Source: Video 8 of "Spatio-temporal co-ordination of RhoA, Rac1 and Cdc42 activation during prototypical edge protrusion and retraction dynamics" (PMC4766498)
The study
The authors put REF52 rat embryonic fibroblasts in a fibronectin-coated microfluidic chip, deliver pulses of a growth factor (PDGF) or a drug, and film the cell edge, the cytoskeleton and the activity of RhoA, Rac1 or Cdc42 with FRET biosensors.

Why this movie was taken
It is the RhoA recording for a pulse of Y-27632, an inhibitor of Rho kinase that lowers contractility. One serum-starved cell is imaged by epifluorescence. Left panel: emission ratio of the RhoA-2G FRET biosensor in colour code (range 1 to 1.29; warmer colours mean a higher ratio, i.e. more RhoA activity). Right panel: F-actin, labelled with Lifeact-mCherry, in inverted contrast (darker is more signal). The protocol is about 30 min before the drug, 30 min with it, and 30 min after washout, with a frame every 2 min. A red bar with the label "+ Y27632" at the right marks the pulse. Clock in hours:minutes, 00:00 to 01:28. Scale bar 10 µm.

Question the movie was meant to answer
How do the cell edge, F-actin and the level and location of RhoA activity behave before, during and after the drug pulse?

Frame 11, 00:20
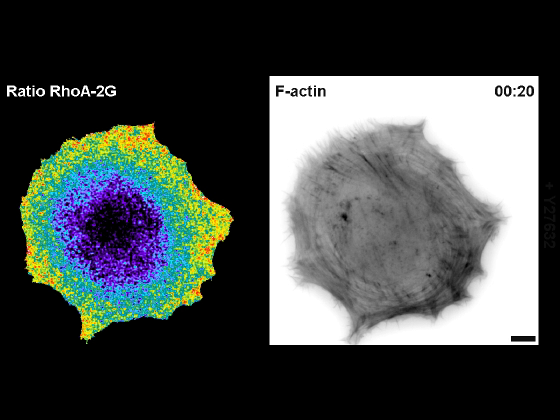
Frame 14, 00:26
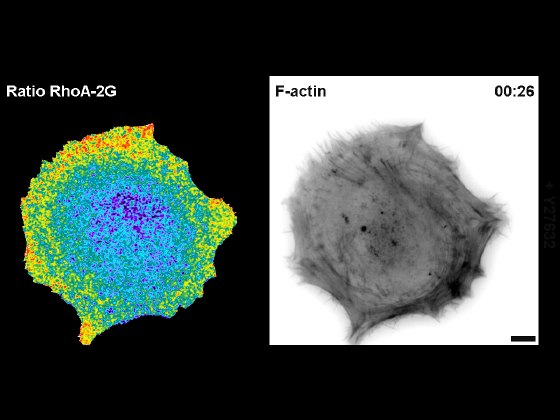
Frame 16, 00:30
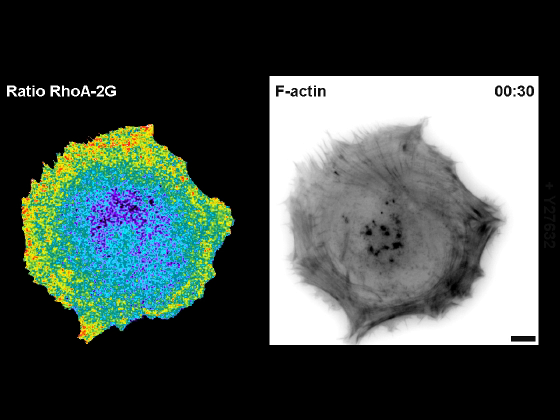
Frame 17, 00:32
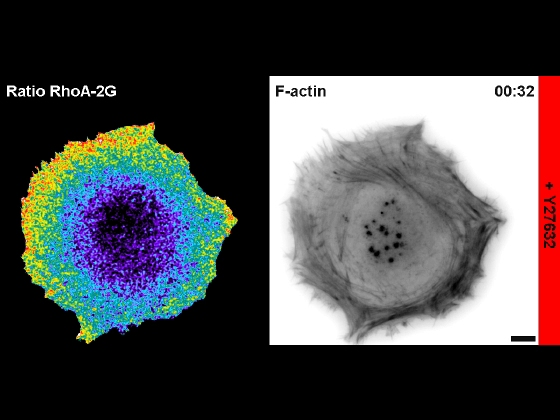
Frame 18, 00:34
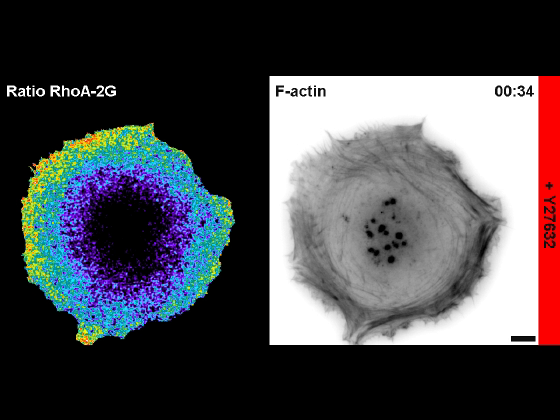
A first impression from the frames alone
Central actin bodies and peripheral bundles trade places, as if competing for one actin pool. Seen: the central Lifeact bodies start before the drug (00:26-00:30), while bundles over the cell body have already faded. They enlarge most at 00:34-00:40, as the lateral and basal bundles thin to fine arcs. They collapse to small puncta at 01:02-01:08, as bundles return along the basal-lateral arc. A diffuse central Lifeact haze deepens and clears on a similar schedule. Established: actin networks can compete for limited monomer, and Lifeact also binds G-actin. Inference: ROCK inhibition may not switch these bodies on but may release actin, or lower tension, so that an existing nucleation site grows. The washout side is the strongest part, because bodies shrink one after another while bundles reassemble. Both could instead respond independently to ROCK, for example through LIM kinase and cofilin.

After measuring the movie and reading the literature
Central actin clumps change before the edge cables
In one fibroblast given a pulse of a Rho-kinase blocker, clumps of actin in the middle and cables near the edge look as if they swap places, but the clumps appear while the edge cables are still strengthening and vanish minutes before the cables return, so a simple hand-over of actin from cables to clumps does not fit this cell; other cells are mixed and the cause is untested.

The tests that would decide the cause could not be run: no nucleator marker, blebbistatin, labelled monomer or unclipped raw data exist here. What follows is timing only.

When a fibroblast loses Rho-kinase activity its contractile cables fall apart. The first reader proposed that actin freed from cables feeds dark bodies in the cell centre and goes back on washout. The bodies are real, sharp and lost one by one. They arise before the drug bar (signal 1.1 at 00:24, 28.9 at 00:28), double after it (66 at 00:36) and are nearly gone at 01:08. Over the whole movie they do run opposite to the cables.

The order does not suit a passive hand-over. While the bodies reached almost half their peak, the right-basal cables became brighter (168 to 174). In the drug the bodies were half grown at 31.5 min, the cables half lost at 36-40 min. On washout, called the strongest part, the bodies were half gone at 63.9 min and the cables half restored at 69-72 min; at 01:04 bodies had lost half and cables had regained at most a tenth. This meets the first reader's own refutation rule, on displayed intensities. One measurement goes the other way: cables over the cell body fade in step with the bodies, so a local exchange there remains possible.

Other cells are mixed. Bodies grow in the drug in 4 of 4 other Y-27632 movies, two of them judged by eye. But bodies lead at both ends in only 1 of 3 measured Y-27632 cells. In the Cdc42 cell, bodies rise as the periphery falls (r = -0.75), and patches near its edge persist while fibres reform. In the Rac1 cell bodies rise and fall with the drug, with coarse timing. A PDGF-treated cell has its largest bodies after washout, with a bright periphery (r = 0.15).

Limits: about 60% of body pixels are clipped at their largest, the cell spreads by 31% and leaves the frame, and Lifeact is a finite probe. I prefer separate responses with different speeds (about 55%); passive feeding (17%) and body-led competition (15%) remain open.

The paper describes loss and return of stress fibres, and Fig. 5A displays these bodies, but the parts read do not analyse them. Reversible central-for-cortical actin shifts with competition for one pool are published for calcium signals (PMC5140269); PMC4961066 reviews competition. What is left is a Rho-kinase example with an order of events in one cell. A next test is unclipped Lifeact with an Arp2/3 or formin marker in Y-27632 and blebbistatin pulses.

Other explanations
1. Bundle dissolution passively feeds the bodies (first reader), about 17%. For: opposite trend in S8; S10 and S9 onset or drug-time change in the same sense; ring bundles fade in step with bodies in S8. Against: peripheral arcs rise as bodies form; bodies are lost before bundles return in S8; the PDGF cell has large bodies with bright bundles.
2. Body-led competition (new nucleation takes actin; collapse releases it for bundles), about 15%. For: bundles lag bodies by 6-10 min in S8. Against: bodies near half of peak before the drug cause no peripheral loss; drug acts directly on bundles; lag comes from one square pulse in one cell.
3. Probe or optical account of the whole effect (Lifeact freed from bundles labels the centre; widefield blur in a thick centre), about 10%. For: haze is central, imaging is epifluorescent. Against: sharp discrete bodies appear before peripheral loss. For the haze alone this is quite possible and untested.
4. Calcium-driven actin reset, about 3%. Same direction, but it lasts minutes and makes a perinuclear/ER shell; calcium was not imaged.

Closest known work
Nearest opened: PMC5140269 (passages), calcium-mediated actin reset. Same: Lifeact, central actin rises as cortical actin falls, reversible, modelled as competition for one monomer pool. Differs: calcium trigger, INF2 at ER, synchronous and over in minutes. Left as new: discrete long-lived bodies in a Rho-kinase inhibitor pulse, and their order relative to cables in one cell.
PMC4961066 (opened passages), review of network competition; Arp2/3 loss in mouse fibroblasts removes lamellipodia and adds filopods and stress fibres. Differs: genetic, no central bodies.
PMC5708734 (search only): cortical actin nodes with podosomal proteins; possible identity of small puncta.
PMC5056443 (search only): actin cycling on mitochondria; possible identity, untested.
PMC4766498 (source, opened): bodies pictured, not described in the parts read.

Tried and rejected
Body thresholds 25, 40, 60: same timing. Four peripheral sectors by mean, 95th percentile and texture: intensity measures agree; texture was noisy and not used. Mass balance dropped (clipping, crop). First run on other movies returned nothing; repeated in a check with sampling every 2-3 frames and a different body mask, so lags there are coarse. In S5 and S9 that score also picks up nuclear-ring or persistent features; peripheral mean in these cells includes spreading and retraction, not bundles alone. S2 was viewed, not measured. VASP TIRF in S4 shows no obvious patch under an interior actin spot near the inset edge, too little overlap to judge. Eight literature searches found no report of these bodies under Rho-kinase inhibition.

